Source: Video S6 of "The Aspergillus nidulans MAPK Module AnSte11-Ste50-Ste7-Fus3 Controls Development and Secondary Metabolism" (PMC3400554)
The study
The authors examine the Aspergillus nidulans counterparts of the yeast mating-pathway kinases (AnSte11, AnSte7, AnFus3) and the adaptor AnSte50, using gene deletions, protein purification and live imaging of tagged proteins in growing hyphae.

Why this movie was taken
It is one of several time-lapse movies following pairs of module proteins in living hyphae. The pair here is the MAP3K AnSte11 [SteC] and the MAP2K AnSte7 [MkkB], fused to the N- and C-terminal halves of EYFP (bimolecular fluorescence complementation), so signal appears where the two proteins come together. The caption calls this signal yellow; it is displayed green in the frames. Red is mRFP::Histone2A, marking nuclei. No deletion or treatment is mentioned. Single panel, spinning disc confocal, 1 min between frames; the printed clock runs from 4 to 39 min. Scale bar 2 µm. Whether this is a single focal plane is not stated for this movie.

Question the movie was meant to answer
Where are the AnSte11-AnSte7 spots within the hypha, and does their position relative to the cell edge and the nuclei change, or not, over time?

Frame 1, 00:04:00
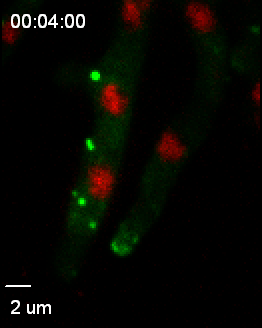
These are hyphae of *Aspergillus nidulans*, tubular cells in which several nuclei share one cytoplasm and growth is concentrated at the tip. In the yeast mating pathway, the MAP3K Ste11 phosphorylates the MAP2K Ste7, which activates the MAPK Fus3, and Fus3 can carry the signal into the nucleus. The *Aspergillus* counterparts serve asexual and sexual development (PMC6224500), and a homologous cascade drives hyphal fusion in *Neurospora*. Here, split EYFP lights up where AnSte11 and AnSte7 come together, so the movie asks whether this upstream pair stays at the cell edge or travels toward nuclei. Reassembly of GFP-type halves is generally irreversible (PMC6597557), so a spot reports where joined pairs are, not whether they are signalling or newly formed.

At 4 min the pair is unevenly distributed. One hypha holds discrete, bright spots, mostly along one flank and a few near its nuclei; the brightest sits where a faint side projection, possibly a branch, meets the hypha. The neighbouring hypha instead concentrates the pair at its tip, in a patchy cap following the apical membrane, where a kinase complex would be well placed to receive external cues. The first hypha's own dim end, perhaps out of focus, shows only a faint speck. Weak cytoplasmic signal fills both hyphae but drops to less than half over the histone-marked nuclei, so the diffuse pair is largely kept out of them. Spots near a nucleus may lie above or below it, so contact with the envelope is unproven.

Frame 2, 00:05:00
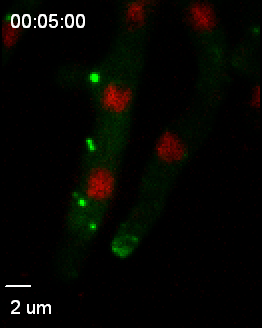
The AnSte11-AnSte7 assemblies hold their places over this minute while a nucleus beside them shifts. In the first hypha the nucleus nearest the brightest spot changes outline, from elongated to broad with a notch, and edges slightly away from the flank. The spot does not follow it, so the two are probably not rigidly linked. Nuclei are pushed and turned by microtubules and motors, and the notch could be the histone-poor nucleolus rotating into view. The rod-shaped assembly farther along the flank also stays put, which suggests anchoring at the cortex or slow diffusion of a large cluster; one minute cannot separate these.

In the neighbouring hypha the pair still lines the apex, now looking more like a rim around a dimmer interior, which fits association with or just beneath the membrane. The tip's small forward shift is no larger than the displacement of several spots, so growth is not yet established. No spot visibly travels to or enters a nucleus.

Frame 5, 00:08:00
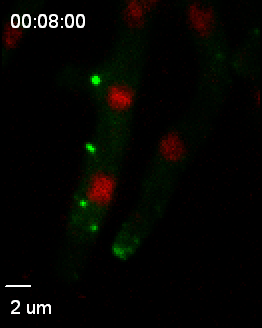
The AnSte11-AnSte7 assemblies remain at their stations for another three minutes, while the nuclei move independently. In the first hypha, the brightest spot, the rod and the two spots beyond it shift together by only a small amount, as drift would produce. The far nucleus moves further and closes in on its neighbouring spot without pushing it along. The nucleus by the brightest spot loses its notch and becomes compact; rotation or a change in focal depth is likelier than mitosis, since the other nuclei show no matching condensation.

The rod tilts but keeps its place on the flank, so it is probably held loosely, perhaps at one point, or consists of two adjacent clusters that can shift.

In the neighbouring hypha the tip advances no more than the spots do, so extension is still undetected. The apical pool persists but becomes patchier and weighted to one side. Rearrangement at the membrane or refocusing could explain this, with bleaching perhaps adding to the general dimming.

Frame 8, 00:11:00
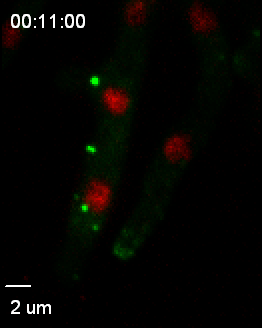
One AnSte11-AnSte7 assembly now moves within its hypha while the others stay put. The spot beside the far nucleus slides roughly 0.3 to 0.4 µm along the hypha, mostly in the first minute, narrowing its gap to the stationary spot beyond. The nucleus shifts further the same way until the two appear to touch. The spot may be nudged by the nucleus, carried by the same local cytoplasmic movement or loosely tethered to the envelope, so anchoring need not be equal for every assembly.

The other nucleus edges toward the flank in the last minute without displacing the brightest spot, and the rod keeps its place while tilting further. This favours cortical attachment for those two, but no spot enters a nucleus.

In the neighbouring hypha, the apical pool stays but dims and its patches rearrange. The tip makes no measurable advance, although actively growing *A. nidulans* tips often extend several tenths of a micrometre per minute, so this one is probably slow or paused. Apical enrichment therefore persists without detectable growth.

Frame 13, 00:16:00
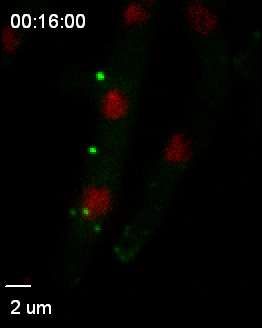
Individual AnSte11-AnSte7 assemblies now relocate, at different times and in different directions, so they are not one rigidly fixed array. The brightest moves about 0.5 to 0.6 µm across the base of the projection, mostly between 12 and 14 min, while the nearby nucleus drifts the other way. I earlier favoured fixed cortical attachment for this assembly; it now looks mobile, or attached to something that moves. The rod holds its place and turns, ending compact, perhaps seen end-on.

The spot beside the far nucleus creeps the same way as it, only about 0.2 µm beyond the general drift, and ends overlapping its margin. Pushing, common cytoplasmic movement or tethering could do this; a position above or below the nucleus could give the same overlap, so entry is not shown. In the last minute a faint assembly, present on the flank near this nucleus since the start, vanishes from its station, and one of similar brightness lies about 1.3 µm farther along. Matched loss and gain suggest a single rapid jump, though one spot leaving focus as another enters remains possible.

The neighbouring apex shows no measurable extension. Its pool has dimmed faster than the cytoplasm since the start, so bleaching alone is unlikely to explain the loss; discrete patches now also line the flanks just behind the tip, so dispersal or refocusing may contribute.

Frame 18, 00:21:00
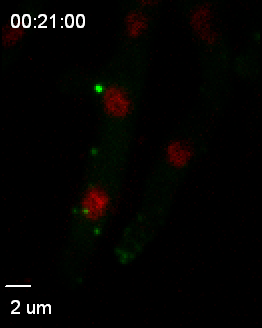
The AnSte11-AnSte7 assembly I called a rod comes apart, so it was probably two adjoining clusters or a divisible one, not a single rigid body. Between 16 and 17 min its compact signal gives way to two dimmer spots about 0.8 µm apart. One keeps its station while the other moves along the flank toward the far nucleus, reaching roughly 1.6 to 1.7 µm separation by 20 min. At 21 min no bright spot remains there, but a much fainter one lies about 1 µm farther on, at the near margin of the far nucleus. It is probably the same fragment, arriving while leaving focus; a one-minute gap and the lost brightness leave this uncertain.

The brightest assembly moves about 1 µm to the edge of its nearby nucleus, mostly from 17 to 19 min, then stays. The nucleus shifts little, so the assembly closed the gap. Transport, cytoplasmic movement or diffusion could explain this; a lasting pause would support tethering there. The spot already overlapping the far nucleus remains at its margin, without demonstrated entry.

The neighbouring apex remains patchily enriched without measurable extension.

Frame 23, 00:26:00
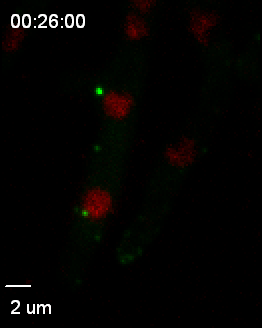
The AnSte11-AnSte7 pair now stays beside nuclei without visibly entering them. The brightest assembly has kept its place at the edge of its nucleus since about 19 min, drifting only about 0.2 to 0.3 µm, mostly by 23 min, while the nucleus shifts and changes outline, ending notched. That lasting proximity modestly supports a tether, but the assembly keeps to one side as the nucleus reshapes or turns. Confinement between nucleus and cell edge would look similar.

The spot overlapping the far nucleus alternates between just inside its outline and its margin, ending at the margin, as expected for an assembly outside the envelope seen partly above or below it. The spot beyond creeps about 0.5 µm away from that nucleus, mostly after 22 min, while the nucleus hardly moves, so their positions are not rigidly coupled. The remaining half of the former rod stays near the flank; its partner does not clearly reappear.

The neighbouring apex keeps a weaker, patchy pool without measurable extension. Bleaching probably contributes, since several spots dim too.

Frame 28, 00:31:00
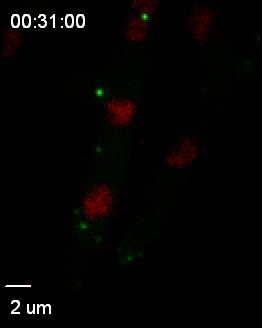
The AnSte11-AnSte7 assemblies are now parting from nuclei, so the tether I suggested last time looks weaker. The brightest assembly barely moves, but its nucleus withdraws about 0.5 µm and opens a clear gap. Confinement or attachment near the cell edge explains that better than a firm link to the envelope.

The assembly overlapping the far nucleus leaves it, moving about 1 µm along the hypha in two steps, after 27 and after 29 min, while that nucleus hardly shifts. It was therefore probably above or below the nucleus, not inside it. The remaining half of the former rod wanders roughly 0.4 µm and returns, as a loosely held cluster would.

At 29 min a bright assembly appears at the limit of view, then moves about 0.75 and 0.5 µm in successive minutes, ending between the two nuclei there. It probably came from farther along the hypha, although refocusing could explain its first appearance.

The neighbouring apex keeps a dim, patchy pool without measurable extension.

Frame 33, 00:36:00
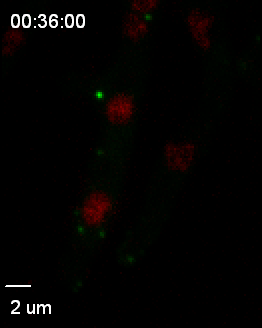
The AnSte11-AnSte7 assemblies now make short, local movements beside nuclei that shift independently. The brightest keeps its place apart from slight drift, while its nucleus rounds up and, from 34 to 36 min, partly closes the gap. The nucleus accounts for most of this approach, which again favours confinement near the cell edge over a tether to the envelope.

At the far nucleus, one assembly advances about 0.4 µm toward it, mostly by 34 min, as the nucleus shifts the opposite way. Converging motion rules out simple pushing; neither this assembly nor its neighbour visibly enters.

The newcomer between the two upper nuclei swings about 0.5 µm to one side, overlapping their facing margins at 33 min, then is clear of them by 35 min and ends near the opposite side. So brief an overlap fits passage above or below a nucleus better than entry, though entry is not excluded. After its earlier one-way run, this looks like confined wandering, though motors reversing direction remain possible.

The former rod's remaining half dims in place, and the neighbouring apex retains mainly one weak patch, without measurable extension. Bleaching or focus could cause both losses.

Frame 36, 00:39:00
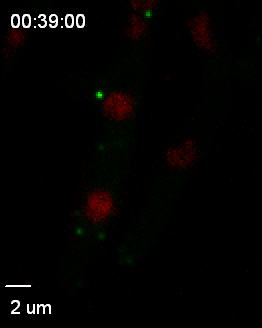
The AnSte11-AnSte7 assemblies end the movie outside nuclei, and most barely move, but one makes a long round trip. The newcomer between the two upper nuclei runs about 1.4 µm back toward the limit of view by 38 min, then returns about 1.2 µm in the last minute, nearly to its start. That exceeds the confined wandering I proposed, so motors reversing direction, cytoplasmic flow or freer diffusion become likelier; minute sampling cannot separate them.

The brightest assembly stays fixed while its nucleus moves about 0.3 µm toward it, nearly closing the gap. The far nucleus instead edges away from its two neighbouring assemblies, which shift only slightly the other way. Nuclear motion thus sets much of the spacing without towing assemblies. The former rod's remaining half creeps steadily about 0.4 µm along the flank.

The neighbouring apex keeps a faint pool without measurable extension. Across the movie, no assembly demonstrably enters a nucleus, although brief or weakly fluorescent entry would be missed.

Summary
In yeast, Ste11 activates Ste7, which activates Fus3, so where the counterpart pair AnSte11-AnSte7 meets bears on where the signal can be passed on. Here the joined pair occupies two kinds of site in multinucleate hyphae. At 4 min one hypha carries discrete assemblies along a flank and near nuclei, while its neighbour holds a patchy apical pool; the weak cytoplasmic signal is depleted over nuclei. Most assemblies keep their stations through 8 min. The brightest moves away from its nucleus between 12 and 14 min, then about 1 µm to its edge between 17 and 19 min. A faint flank assembly apparently jumps about 1.3 µm by 16 min. Around 17 min a rod-shaped assembly separates into two, and one part probably reaches the margin of the far nucleus by 21 min. That nucleus comes to overlap another assembly by 16 to 21 min, which lies outside it by 31 min. A bright newcomer appears at 29 min and makes a round trip by 39 min. The apical pool fades without measurable extension; the tip's net displacement, roughly 0.8 to 0.9 µm, is shared by the hyphal walls and side projection, so net shifts must be read against this drift. Bleaching or focus probably explains much of the dimming, but the apical pool fades faster than the cytoplasm at first, so some dispersal is possible.

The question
The movie answers this partly. AnSte11-AnSte7 assemblies lie mostly near the flank or at the apex (4 and 8 min), and some lie beside nuclei, with weak cytoplasmic signal elsewhere. A related BiFC pair, SteC with the scaffold HamE, was also reported at tips, plasma membrane and nuclear envelope (PMC6224500). Positions here do change: most assemblies wander by less than a micrometre between frames, while the flank assembly, the rod fragment and the newcomer appear to travel further. Distance to nuclei changes because assemblies approach, as at 19 min, and because nuclei move, as when a gap opens at 31 min and narrows by 39 min. The overlap at 21 min resolves outside the nucleus by 31 min, and a brief overlap at 33 min clears by 35 min, so no entry is demonstrated. Without a membrane or envelope marker, or depth information, neither cortical attachment nor nuclear contact is proven. Stable split EYFP could also alter normal movement.

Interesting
1. The pair forms an apical pool in one hypha and scattered assemblies in the other. This could reflect different growth or signalling states; the contrast is clear, its meaning uncertain. Imaging many growing, paused and fusing tips with single-fluorophore tags and a membrane marker would test it.

2. The rod separates around 17 min. It may be a divisible complex, or two neighbouring clusters, perhaps on vesicles; I am fairly sure of the separation, less of one part's arrival at the far nucleus, and unsure of the cause. Fast volumetric imaging with endosome markers, plus a control BiFC pair to exclude aggregation caused by EYFP reassembly, would help.

3. The newcomer reverses over more than a micrometre while the brightest assembly, once drift is allowed for, stays nearly fixed after 19 min. Mobile and retained populations may coexist, and one assembly can switch between the two; the difference is fairly secure, but motor transport is a guess. Imaging at sub-second intervals, with microtubule or actin drugs and dynein or kinesin mutants, could separate transport from flow and diffusion.

